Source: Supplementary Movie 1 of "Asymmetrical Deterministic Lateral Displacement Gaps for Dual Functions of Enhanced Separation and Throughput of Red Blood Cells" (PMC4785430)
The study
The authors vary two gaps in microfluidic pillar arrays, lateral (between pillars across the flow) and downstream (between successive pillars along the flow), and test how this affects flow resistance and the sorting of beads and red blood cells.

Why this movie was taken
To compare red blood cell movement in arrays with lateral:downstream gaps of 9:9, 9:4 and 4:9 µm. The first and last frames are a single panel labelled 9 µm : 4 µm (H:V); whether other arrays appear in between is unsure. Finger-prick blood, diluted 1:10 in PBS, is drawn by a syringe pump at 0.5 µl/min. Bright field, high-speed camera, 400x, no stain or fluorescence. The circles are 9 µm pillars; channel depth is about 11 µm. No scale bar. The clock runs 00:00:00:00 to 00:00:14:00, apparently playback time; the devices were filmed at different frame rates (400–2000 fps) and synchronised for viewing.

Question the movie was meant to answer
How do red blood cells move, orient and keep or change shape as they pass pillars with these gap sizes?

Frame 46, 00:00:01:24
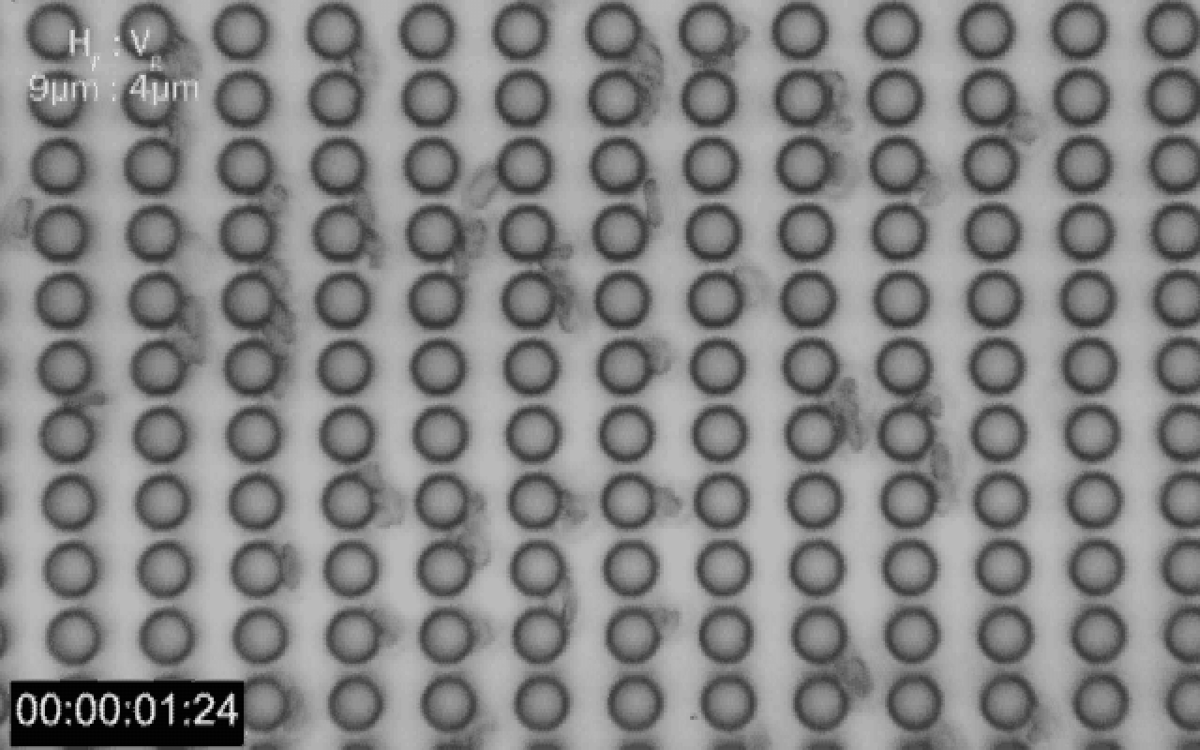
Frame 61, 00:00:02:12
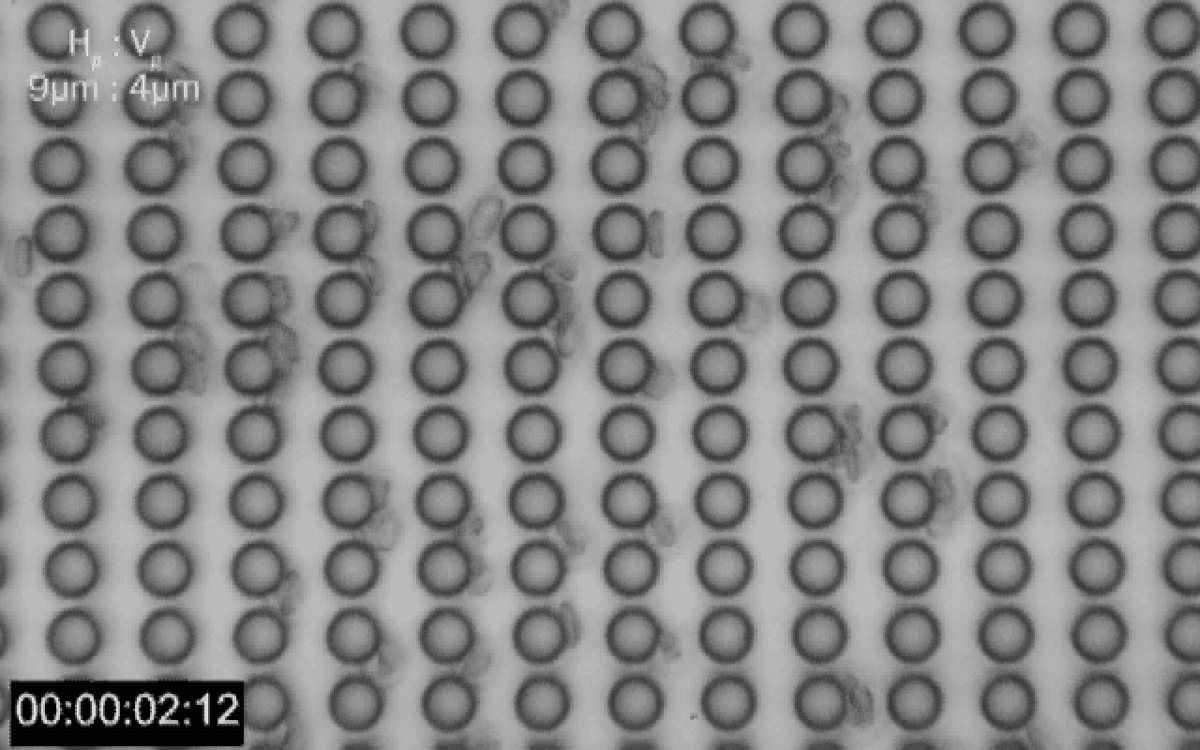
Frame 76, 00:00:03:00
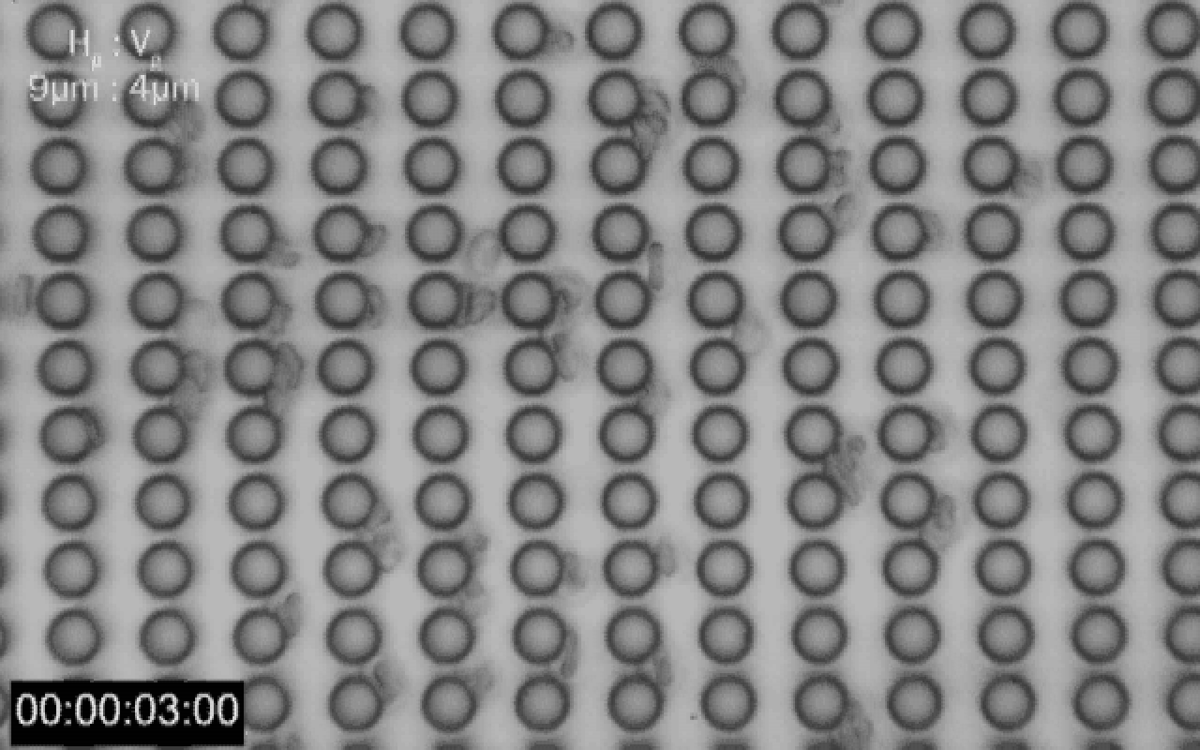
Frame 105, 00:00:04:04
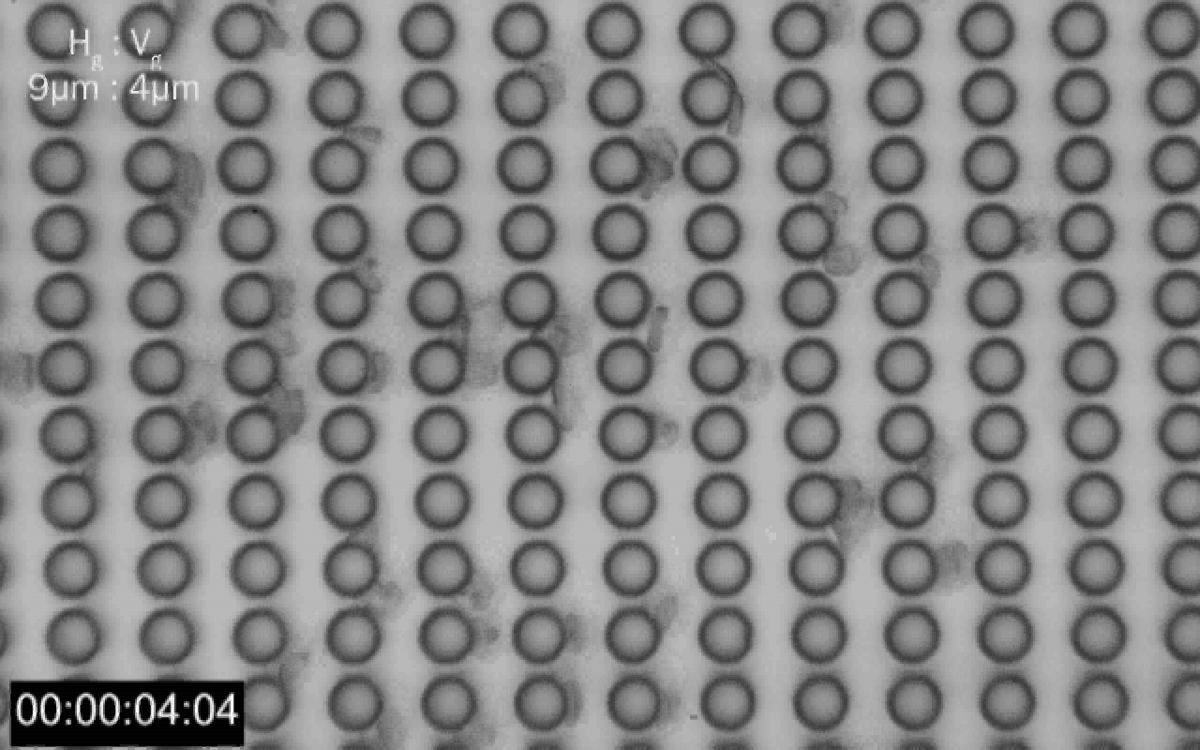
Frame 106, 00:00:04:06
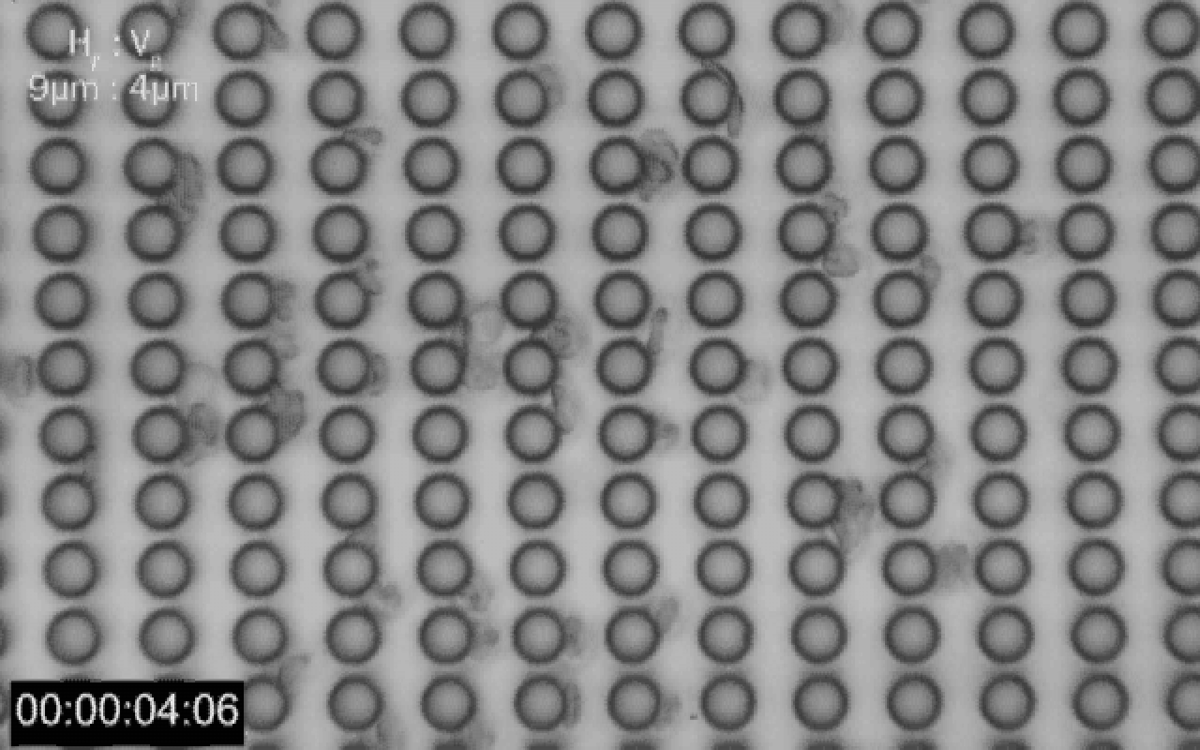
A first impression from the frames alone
One cell is caught in two successive downstream gaps yet returned to its lane each time. Seen: a thin cell reaches past the middle of one 4 µm gap by 01:24, is drawn back out, creeps round the post, lies almost wholly inside the next gap around 09:16, then slides out onto the following post's lane side. Neighbours travel several rows meanwhile. Known: displacement theory predicts either bumping or crossing, set by the first streamline beside the post. Inference: a third behaviour, repeated partial entry and rejection, may occur for cells sitting almost on the dividing streamline. It would spread transit times without changing lane. Stickiness or a stiff membrane could also cause it.

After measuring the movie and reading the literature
A red cell lingers repeatedly in side gaps
In a post array meant to steer red blood cells along one lane, one tracked cell twice slipped partway into the narrow gap between two posts, stayed, and came back out on the same side, advancing four to five times slower than its neighbours without changing lane.

What is untested comes first. There is no flow map, no depth, no uncoated or rigidified control and no 9:9 clip, so the cause is inferred. Five of 17 long gap events were still in progress at the last frame.

Deterministic lateral displacement is usually described with two fates: a cell is bumped along its lane or crosses between posts. In the column at x≈708 one thin red cell slides round a post, pushes its front into the 4 µm gap beneath, stays, comes back out, drapes over the next post and repeats this at the next gap. The gap centres are occupied for 128 and 138 frames; the median event lasts 15, and only 3 of 183 complete ones reach 100. The front stops 16-17 px past centre, short of the far mouth at 23. One row takes 173 frames against 33-44 in columns of mostly free cells. A continuous contour band makes it one cell. A second cell overlaps it at the first gap and leaves, so the first description partly mixes two.

How general? One cell clearly makes two long entries; a solitary cell in column 56 makes shorter ones at 2 of 4 gaps; column 801 is possible. Of 17 events of at least 40 frames, all 12 that finished ended on the lane side, though several barely passed centre in crowded lanes. Of the five unfinished, three fill the far half of the gap and two are still advancing, so this may sometimes be the start of crossing. A separate third mode is not shown.

The best explanation is lingering: each gap takes a little lane flow, each post is a bifurcation apex, and a flexible disc pulled both ways stalls. Lingering near a separating surface is known in vessel-like bifurcations, and flexible cells linger longer than rigid ones. Against a purely flow-driven return, about 16 of 21 px of the gap 2 withdrawal happened while neighbours filled the lane; in gap 1 the final part happened with a clear lane. Adhesion is not excluded, although the devices were Pluronic-treated.

The source paper says the small gap confines cells and does not hinder them. Its figures show lane cells, outlet positions and 4:9 clogging, not dwell. The movie supports confinement, with delay for a few cells. What remains new is lingering repeated at successive gaps of such an array, seen clearly in one cell. Next test: tracked dwell times in 9:9 and 9:4 arrays with normal and rigidified cells, coated and uncoated.

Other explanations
Neighbour cells drive release (about 15% as main cause, more as a helper). FOR: in gap 2 the front moved only from -16 to -11 px with a clear lane (252-282), and the other 16 of about 21 px (to +5 at 318) while neighbours filled the lane, and faster; in gap 1 retreat began while the pill cell was alongside (60-95). AGAINST: in gap 1 the final -7 to +11 px (102-144) occurred with a clear lane; column 56 re-exits with no other cell in its own lane.
Weak adhesion (about 20%). FOR: it is also slow along the post side, about 80 frames over roughly 120 degrees (read); coating may be imperfect. AGAINST: continuous sliding and smooth withdrawal.
Stiff or abnormal cell (about 5%). AGAINST: it bends round the post; rigid cells linger less in vivo.
Floor or roof friction: cannot be excluded, no depth.
Different cells at the two gaps or splice: under 3%; continuous in 7-frame crops and kymograph.
Compression artefact: excluded for events this long.

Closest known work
Nearest, PMC11480766 (opened, passages): RBCs linger at a microfluidic bifurcation apex near the separation surface, residence up to 11 reference times. Same: stall at a flow split. Differs: one vessel-like bifurcation, then entry to a branch. Left as new: the same cell doing it at successive gaps of a DLD array, with return to its lane (1 clear cell, 1 shorter example).
PMC13351919 (opened, passages): healthy RBCs linger longer than rigidified ones in vivo; not DLD.
PMC8303182 (opened, passages): RBCs tumble and bend up to 90° at obstacles in arrays; no gap capture in the passages read.
PMC5052630 (opened, passages): tumbling or tank-treading sets RBC path in DLD; no partial entry in passages read.
PMC4213443 (opened, passages): RBC deformability in DLD; no gap retention in passages read.
PMC6630740 (opened, word search hit only references): 2D simulation, displacement and zigzag modes per abstract.
PMC5658425 (opened, passages): particles equal to the downstream gap obstruct it; rigid large particles.
Eight searches (21-23, 30-33, 35) found no report of serial partial entry; they cover open titles and abstracts only.

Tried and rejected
Point of no return about 16-20 px past centre (in my first draft): dropped; the column 708 cell reached 17-19 px and returned, and the deeper cells are unresolved.
'Withdrawal from gap 2 precedes neighbours': narrowed; it starts before them but mostly happens with them.
Tumbling-phase control of entry: only 1 cell (column 56), dropped as a claim.
Crossing search in 122 gaps: 10 left-only signals. Six had centre signal below 9 beforehand; the 3 with 15-17 and one of the low ones were viewed and are cells of neighbouring lanes. No crossing was found, but the detector had no confirmed crossing as positive control, so this does not show crossings are absent.
Uniqueness: rejected. Splice or identity swap: rejected. Automated lags above about 130 frames in busy columns, including 181 in column 801, not relied on. No absolute times: frame rate of this clip unknown.

